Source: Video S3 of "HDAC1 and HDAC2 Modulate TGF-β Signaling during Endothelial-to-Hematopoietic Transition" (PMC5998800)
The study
The authors ask what the histone deacetylases HDAC1 and HDAC2 do when blood cells arise from hemogenic endothelium, using mouse embryonic stem cells differentiated in culture and mouse embryo tissue.

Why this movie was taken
It is the control for two companion movies, one with both genes deleted by 4-OHT and one with 4-OHT plus the receptor inhibitor SB43. FLK1+ cells were sorted from day 3 embryoid bodies of the Hdac1/2 lox/lox line and grown in blood-promoting Li-Blast culture with ethanol only, so the genes are intact. Single greyscale panel, IncuCyte Zoom; no fluorescent marker is described for this movie. Imaging began a day after plating, hourly. The printed clock runs from day 1, 4:00 to day 1, 19:00 in the usable frames; its zero point is not stated. Scale bar 300 µm; field 1.28 x 1.20 mm. Red circles are added annotations; their meaning is not explained.

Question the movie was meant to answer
How do the shape, attachment and number of cells behave over time in a control culture, including inside the circled areas?

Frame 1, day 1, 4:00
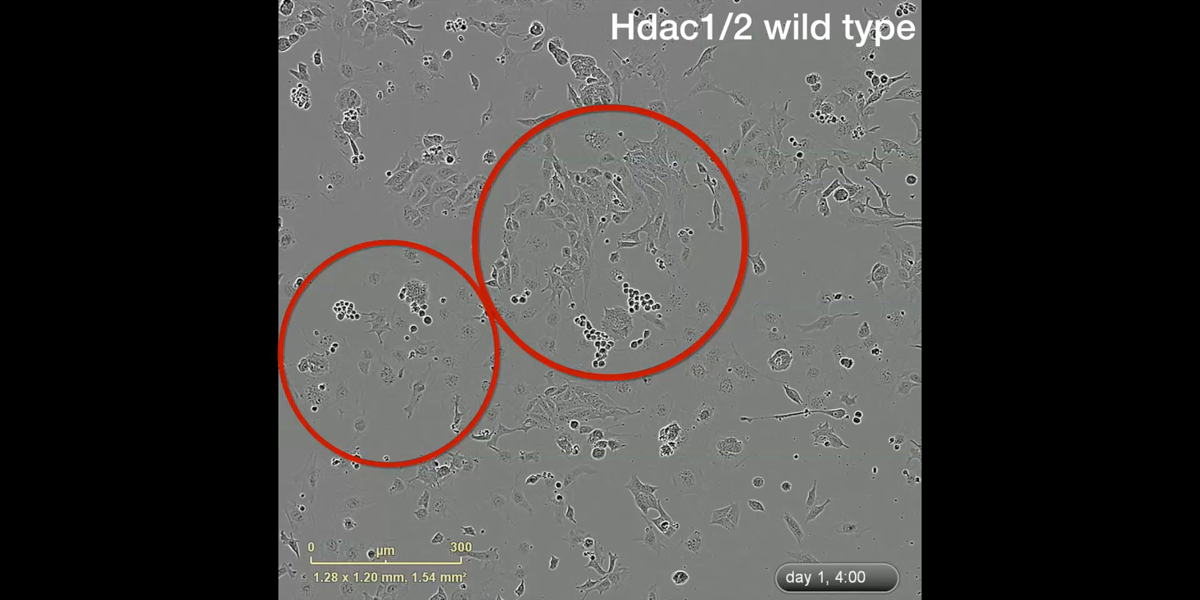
The culture is at an early, mixed stage of blood formation, with most cells still spread on the dish and a minority already round. FLK1+ cells from day 3 embryoid bodies are mesodermal progenitors. In other work, blast culture drives them into endothelial, smooth-muscle and blood fates. Some become hemogenic endothelium, flat cells that switch on a blood programme (RUNX1, then GFI1/GFI1B), lose adhesion, round up and release blood progenitors: the endothelial-to-hematopoietic transition. HDAC1 and HDAC2 remove histone acetyl groups, often in repressor complexes, and could help silence the endothelial programme. Here both genes are intact, so this culture sets the baseline for the deletion movies.

In the larger circle, closely apposed, elongated adherent cells form a patch resembling an endothelial colony, with strings of round, refractile cells at its lower edge. The smaller circle is sparser, holding scattered flat cells and grape-like clusters of round cells, one beside a compact, granular mound. Those clusters are probably early blood cells, produced before filming or descended from rounded progenitors. Without a marker, shape cannot prove identity: a single round cell could also be dividing, dying or poorly attached. Whether flat cells give rise to round ones must come from later frames.

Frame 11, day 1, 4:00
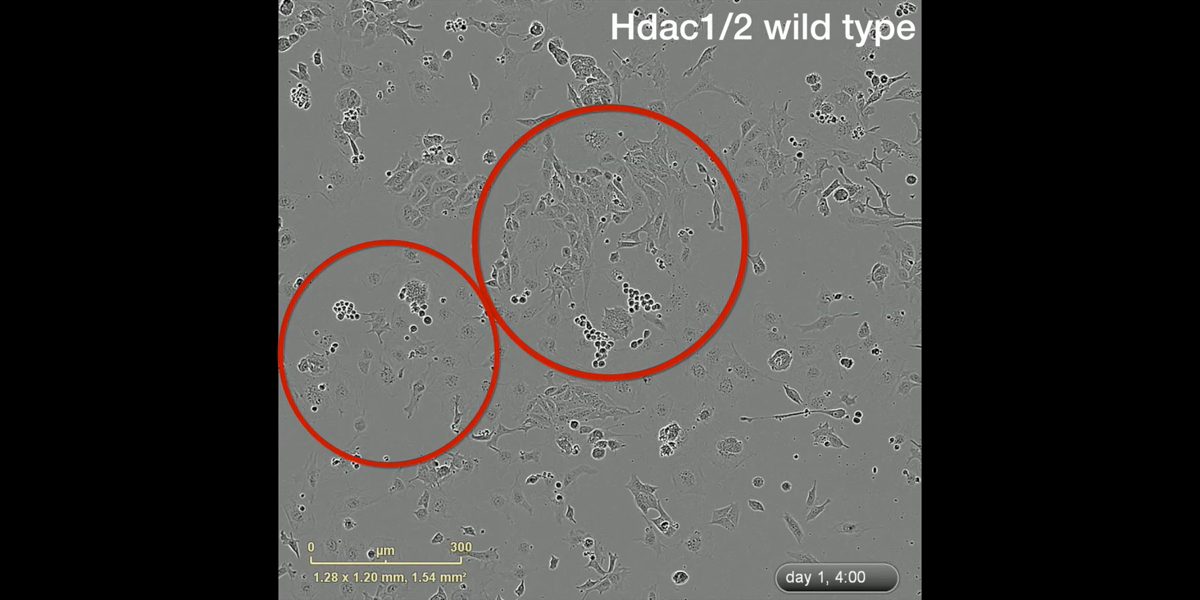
The culture has not moved on: the clock still reads day 1, 4:00, and every flat cell, round cell and cluster keeps its place and shape, so this is the same hourly image held on screen. The stillness therefore says nothing about whether the cells are quiescent, firmly attached or slow to change.

The held image does sharpen one question about origin. In the larger circle, the round cells sit mainly in two groups flanking a compact, granular colony, slightly apart from the elongated patch. They could have come from that colony, from flat cells that have already rounded up, or from a few founders dividing in place. Only later time points can separate these: rounding would use up flat cells, whereas division would enlarge the groups while leaving the flat cells in place.

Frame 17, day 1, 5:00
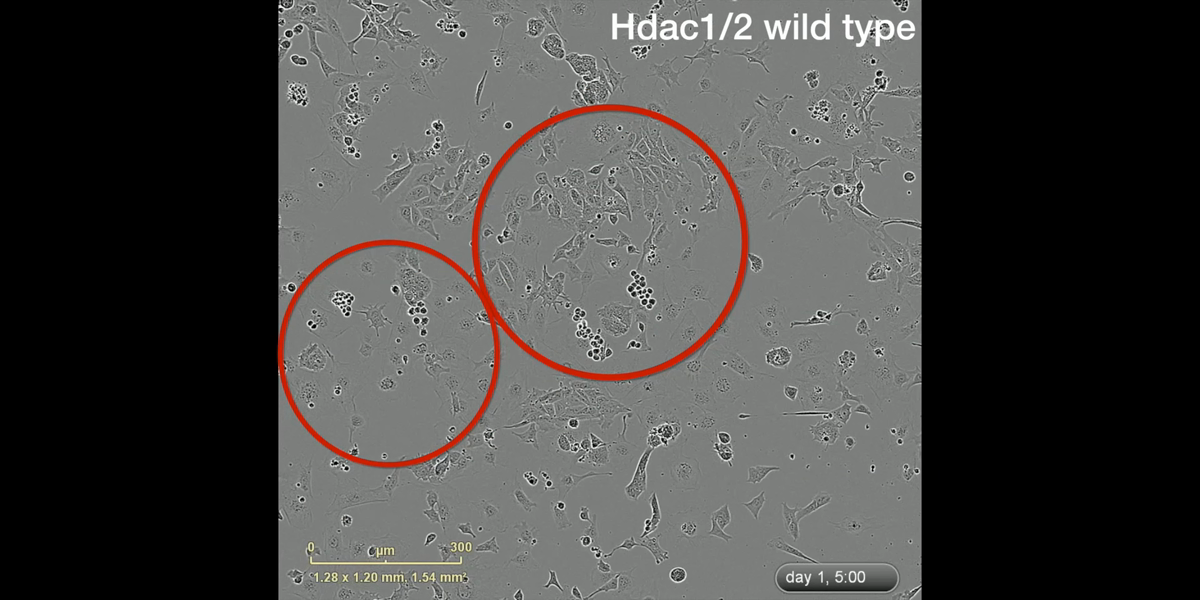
The adherent cells are migrating and reshaping, while the round cells stay grouped and show no clear rise in number. In the larger circle, the elongated patch has loosened: its lower strands have pulled back or shifted, leaving more separate angular cells and wider gaps. Such remodelling probably reflects turnover of cell contacts and of attachments to the dish. It may precede rounding, but ordinary motility would look similar, and one hourly step is too coarse to trace any flat cell into a round one.

The two round-cell groups still flank the compact granular colony, though the right-hand group has rearranged into a tighter column. They are therefore mobile yet not drifting away, probably held by weak adhesion to one another or to the flat cells beneath. In the smaller circle, the mound looks flatter and less refractile, with round cells now lined along its lower edge. They may have moved off it, but release from within is unproven. Neither division nor flat-to-round conversion can yet be favoured.

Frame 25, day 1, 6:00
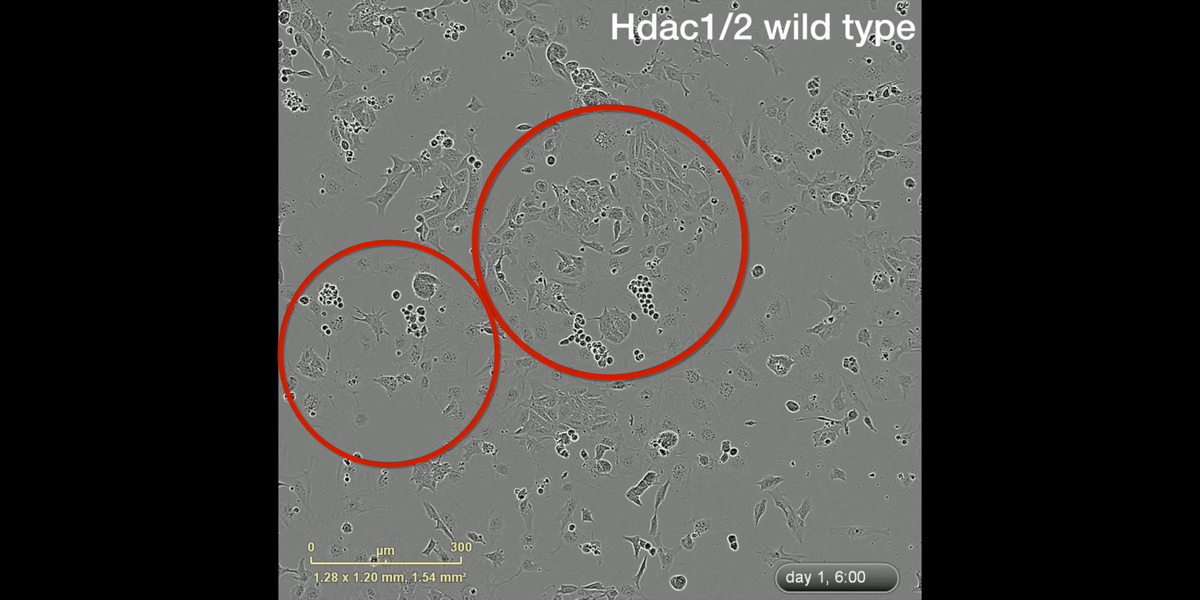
The adherent cells are pulling in and regrouping, and the round cells are beginning to behave independently of the colonies beside them. In the smaller circle, the mound has drawn up again into a compact, sharply bordered body, so its flatter shape an hour ago was reversible and not a sign of dispersal. Actomyosin tension and cell-cell adhesion probably drive this compaction. The round cells that lined its lower edge now sit apart as their own cluster, so they no longer depend on contact with it; their number looks slightly higher, but overlap makes counting unsafe.

Between the circles, a large round cell beside the flat patch has been replaced by two smaller, touching round cells, most simply explained by division. Some round cells may therefore be mitotic rather than newly converted. In the larger circle, flat cells bunch more tightly, the granular colony's border sharpens, and both round-cell groups persist without clear expansion. Division now has some support; flat-to-round conversion remains unshown.

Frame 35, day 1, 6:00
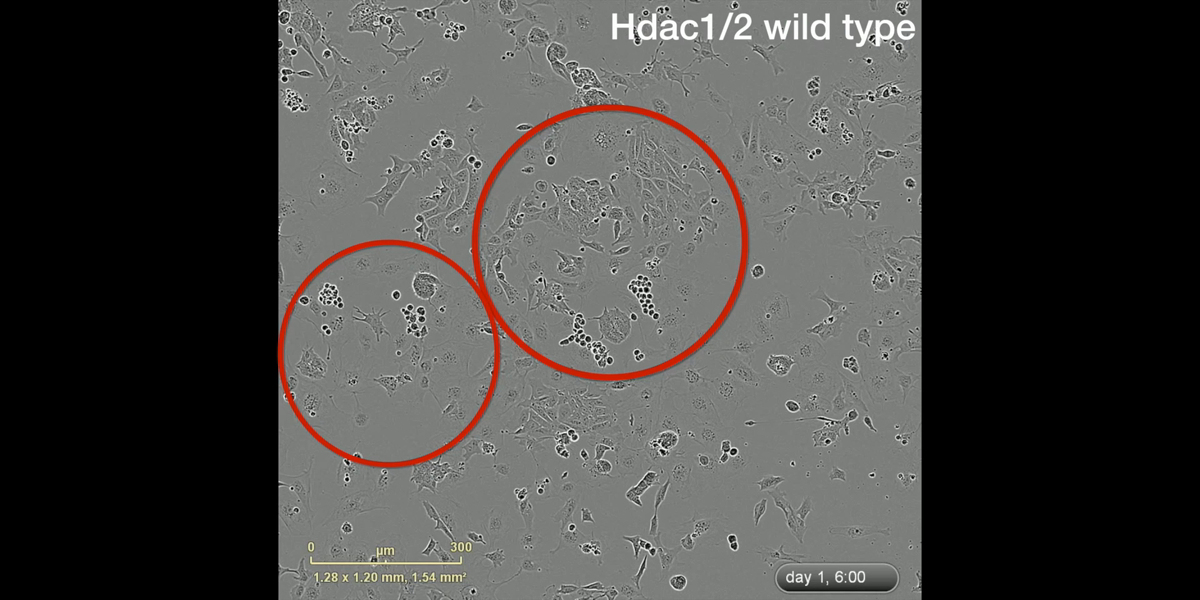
The culture has not advanced: the clock still reads day 1, 6:00 and every flat cell, round cell and colony is unchanged, so this is the same hourly image held on screen. It cannot tell us whether the compaction or the probable division seen in the last step is continuing.

The held image does bear on whether the round cells are healthy. In the larger circle, those in the right-hand group are smooth, fairly even in size and packed side by side, with little sign of the shrinkage or fragmentation expected of dying cells. That fits living, loosely adherent blood progenitors, perhaps a small clone that stayed together after dividing, though cells of separate origin could also have gathered there. The granular colony beside them bears pointed processes at its edge, so it is probably still anchored to the dish while its body pulls in.

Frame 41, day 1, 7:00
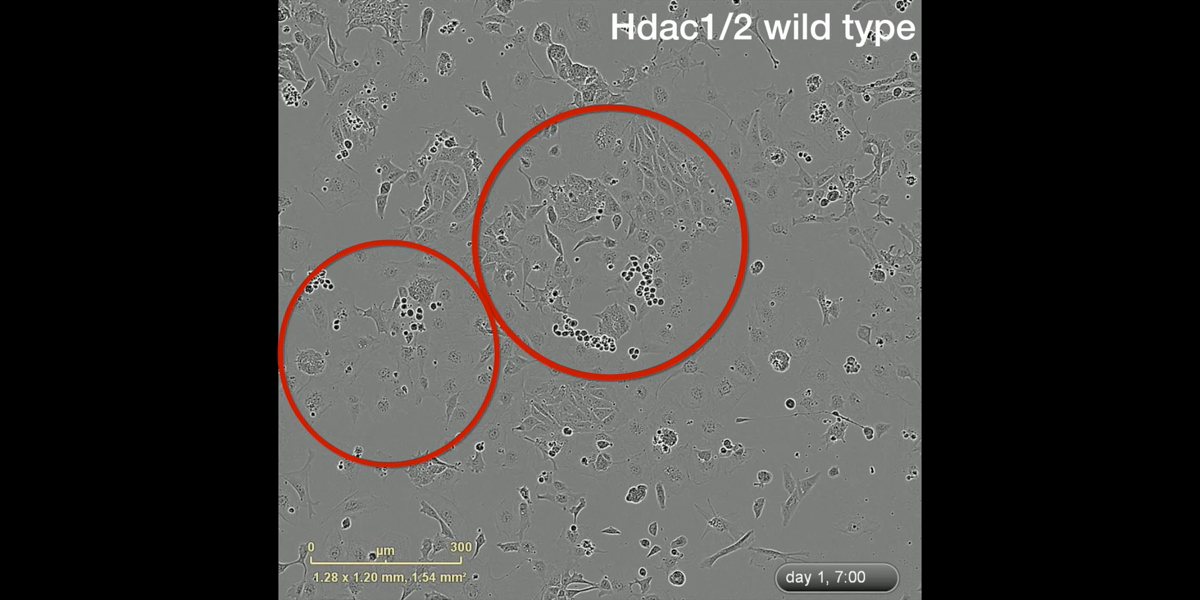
The adherent cells are spreading again, so the contraction seen an hour ago was transient and not a committed step toward rounding and release. In the smaller circle, the drawn-up mound has flattened into a granular patch, and a tight group of angular cells below it has given way to thin, flat ones. Above that circle, flat cells have broadened and realigned into an arch-like sheet. Cycles of actomyosin contraction and renewed adhesion would probably produce this, without any change of fate.

The round cells stay refractile but keep shifting. Those below the mound have loosened and touch its edge again, so their separation at 6:00 was temporary. In the larger circle, the left-hand group has drawn into a compact row, while the right-hand group has opened out and may hold a few more cells. Division or newly rounded neighbours could add cells, but unstacking could merely expose hidden ones. Flat-to-round conversion still cannot be traced.

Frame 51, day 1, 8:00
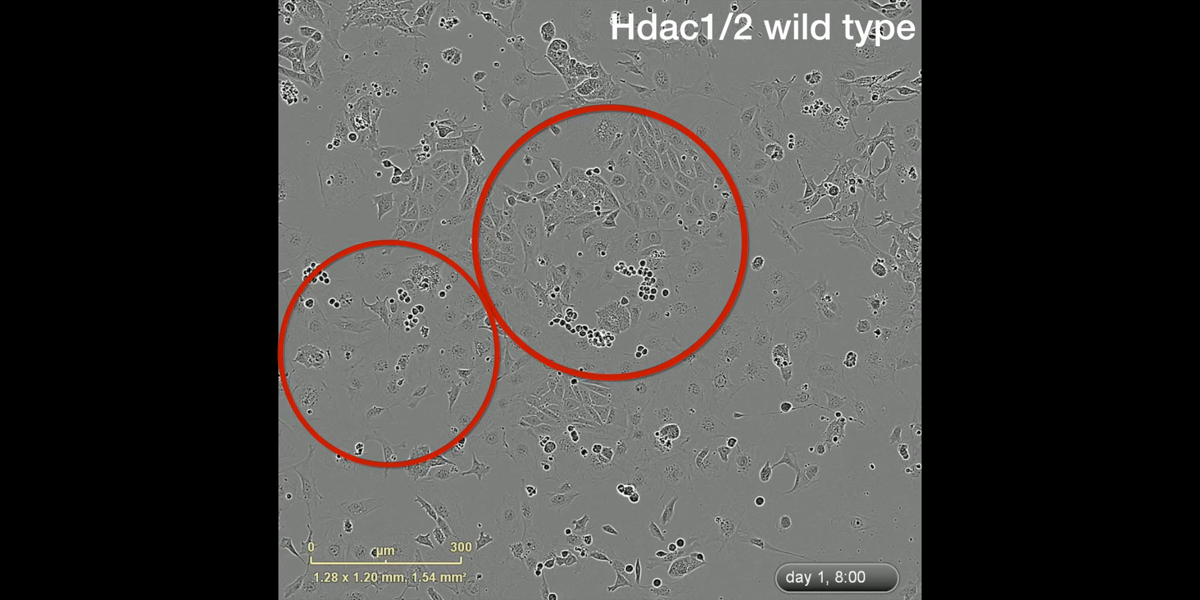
The adherent cells are joining into more continuous sheets, while the round cells remain a separate, loosely attached population that is rearranging and not clearly growing. In the larger circle, the spindle-shaped cells that lay between the upper granular colony and the round cells are gone from that gap. The colony is now broader and more angular, so some probably migrated into it, though others may have spread too thin to follow. Cells at the lower edge of the elongated patch, and in the arch-like sheet outside the circle, now look more polygonal and closely fitted, as when motile cells form stable junctions.

The right-hand round group has closed up into a bent chain with no obvious gain, which weakens my suggestion at 7:00 that it had added cells. In the smaller circle, round cells below the mound have split into smaller clusters, so their mutual adhesion is easily broken. On the mound itself, a knot of two or three strongly refractile bodies has appeared. Some of its cells may be rounding and lifting, or round cells may have crawled or settled onto it. A few round cells now sit at the upper colony's top edge; release, division or arrival from nearby could each explain them.

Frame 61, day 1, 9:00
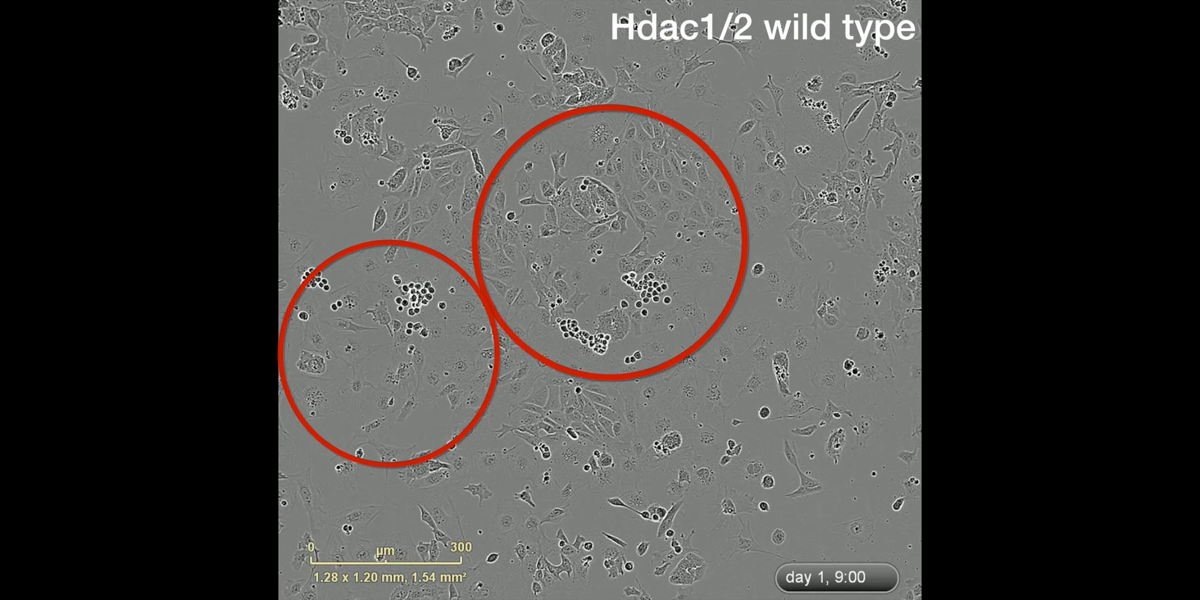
About twenty refractile, separately outlined round cells now cover the mound site in the smaller circle, the first strong hint here that adherent material may give rise to them. Only a faint trace of granular texture shows at their edge, so the mound is either lost or hidden beneath them. The dozen or so round cells beside it at 8:00 cannot readily supply the whole group, because several remain below and no neighbouring group has lost a similar number. Division alone would be very fast for one hour. The mound's cells may have lost dish attachments and firm junctions together, as in endothelial-to-hematopoietic transition, and the refractile knot on it at 8:00 could have been the start. Alternatively, blood-committed cells piled there may have unpacked, or a loose floating cluster may have settled. The count across the field is no higher than an hour ago, about 140 both times, so new production is unproven.

In the larger circle, the upper colony has contracted into a sharply bordered dome with round cells on it, while the lower granular colony remains spread. The colonies therefore do not change in step. The right-hand round group has tightened, without a secure gain.

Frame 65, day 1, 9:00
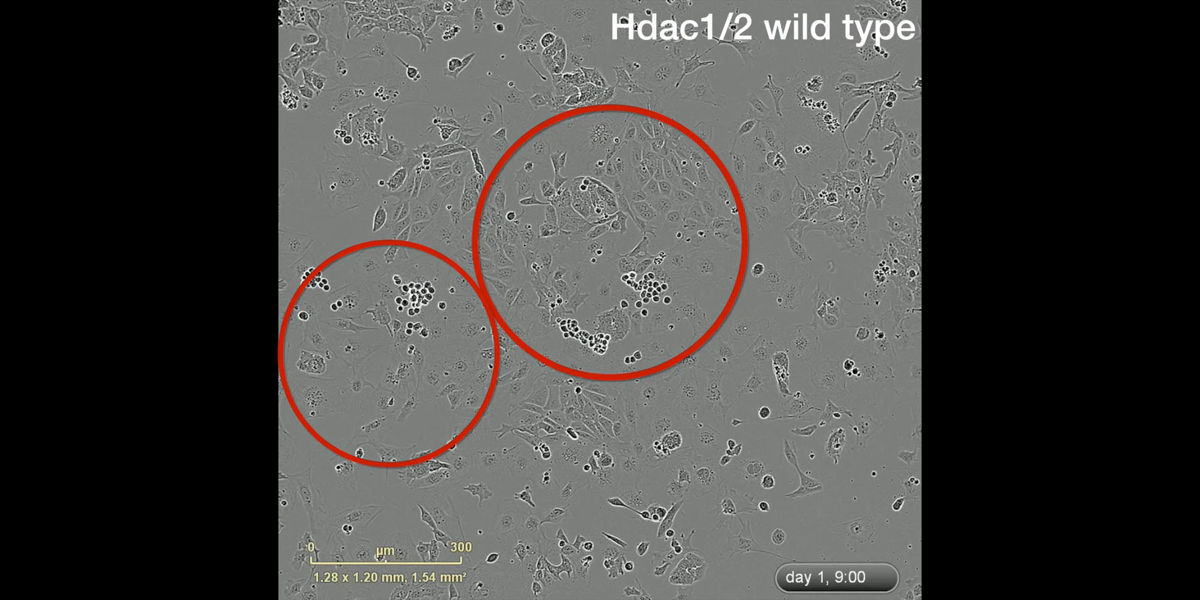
The culture has not advanced: the clock still reads day 1, 9:00 and every cell holds its place, so this is the same hourly image on screen. It cannot show whether the round cells covering the mound site in the smaller circle will stay free, or what lies beneath them.

The held image does show how differently attached the colonies are at one moment. In the larger circle, the upper dome is still tied to the dish by spread, pointed cells around its margin, with only a few round cells on top, whereas the cells at the mound site have separate, smooth outlines and no visible processes. If those cells came from the mound, adhesion is probably lost colony by colony, not through a culture-wide signal. In that case they should remain round and scatter or multiply, and little of the mound should be left; if they had merely unpacked, they could compact again, as the mound did at 6:00; if they settled on top of it, it should reappear when they move.

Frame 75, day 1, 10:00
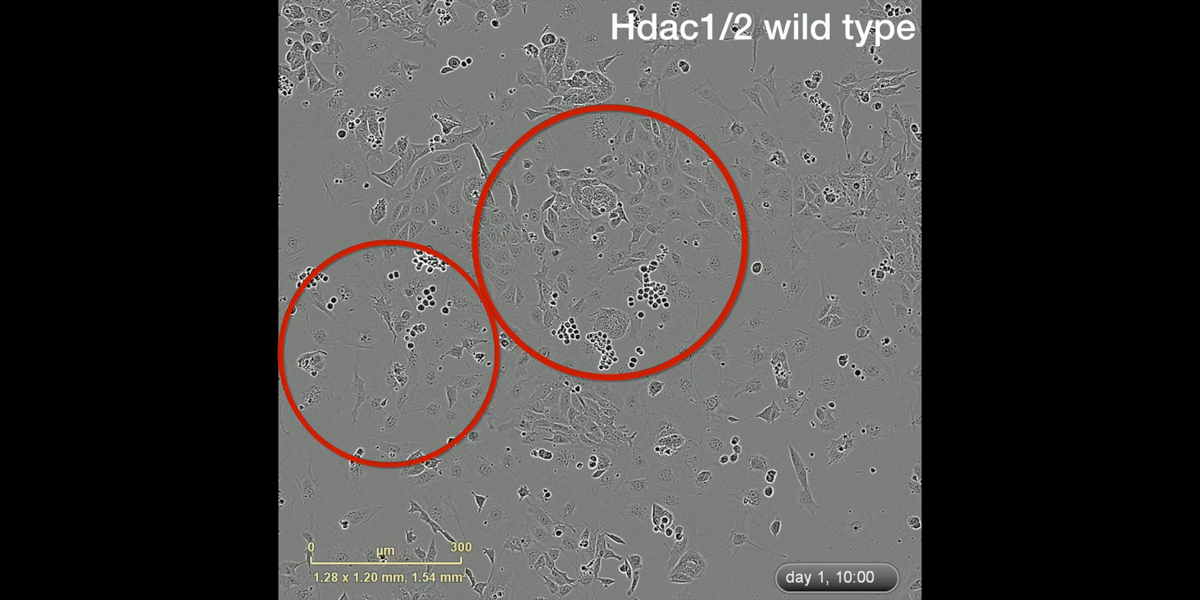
The round cells are staying round and sliding over the adherent layer, with adhesion to one another that is real but easily broken. In the smaller circle, most of the group at the mound site has moved roughly 70 µm to the circle's upper edge, leaving about half a dozen behind. Active crawling could do this, but collective shifts of loosely held cells may also be passive, carried by fluid movement.

Their departure uncovers a thin granular patch about 30 µm wide, where the mound measured about 45 µm at 8:00. The mound therefore did not turn wholly into round cells, as I suggested at 9:00, but it is smaller and thinner than before. Partial release remains possible, since no neighbouring group had lost enough cells to supply the twenty; a floating cluster that settled over the mound would also fit.

In the larger circle, the left-hand row has split into two clusters beside the lower granular colony, and the right-hand group has stretched into a column, perhaps with a few more cells. The upper dome remains compact and attached, with no burst of release. Flat-to-round conversion is again unproven.

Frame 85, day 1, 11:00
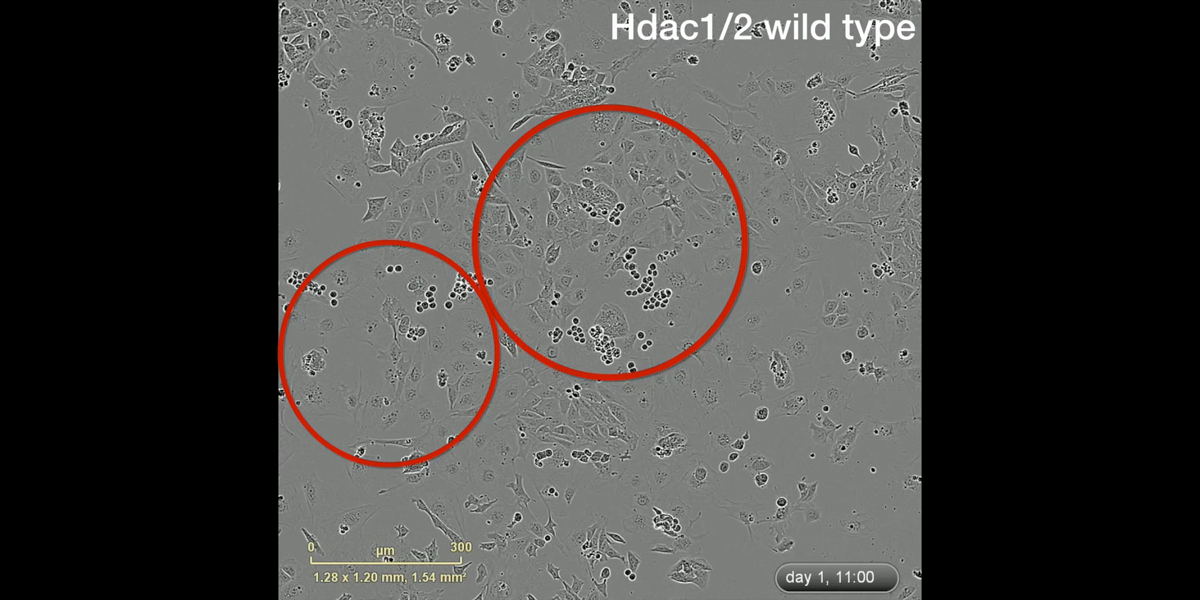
The upper colony in the larger circle has become the best candidate yet for a source of round cells. Its dome has relaxed and lost its sharp border, and roughly ten smooth, refractile cells now line its lower margin, where pointed, attached cells sat an hour ago. Some of those cells may have given up their dish attachments and rounded, as in endothelial-to-hematopoietic transition. Division, or round cells sliding off the colony, could give the same picture.

The right-hand round group has split into a curved chain and a compact block, with at most a modest gain. Part of the left-hand group now abuts the cluster at the lower granular colony, which itself stays spread and attached.

In the smaller circle, the group at the upper edge has shifted roughly 90 µm toward the larger circle, while a neighbouring small cluster has barely moved. Uniform fluid drift is therefore unlikely; active crawling or local differences in adhesion fit better.

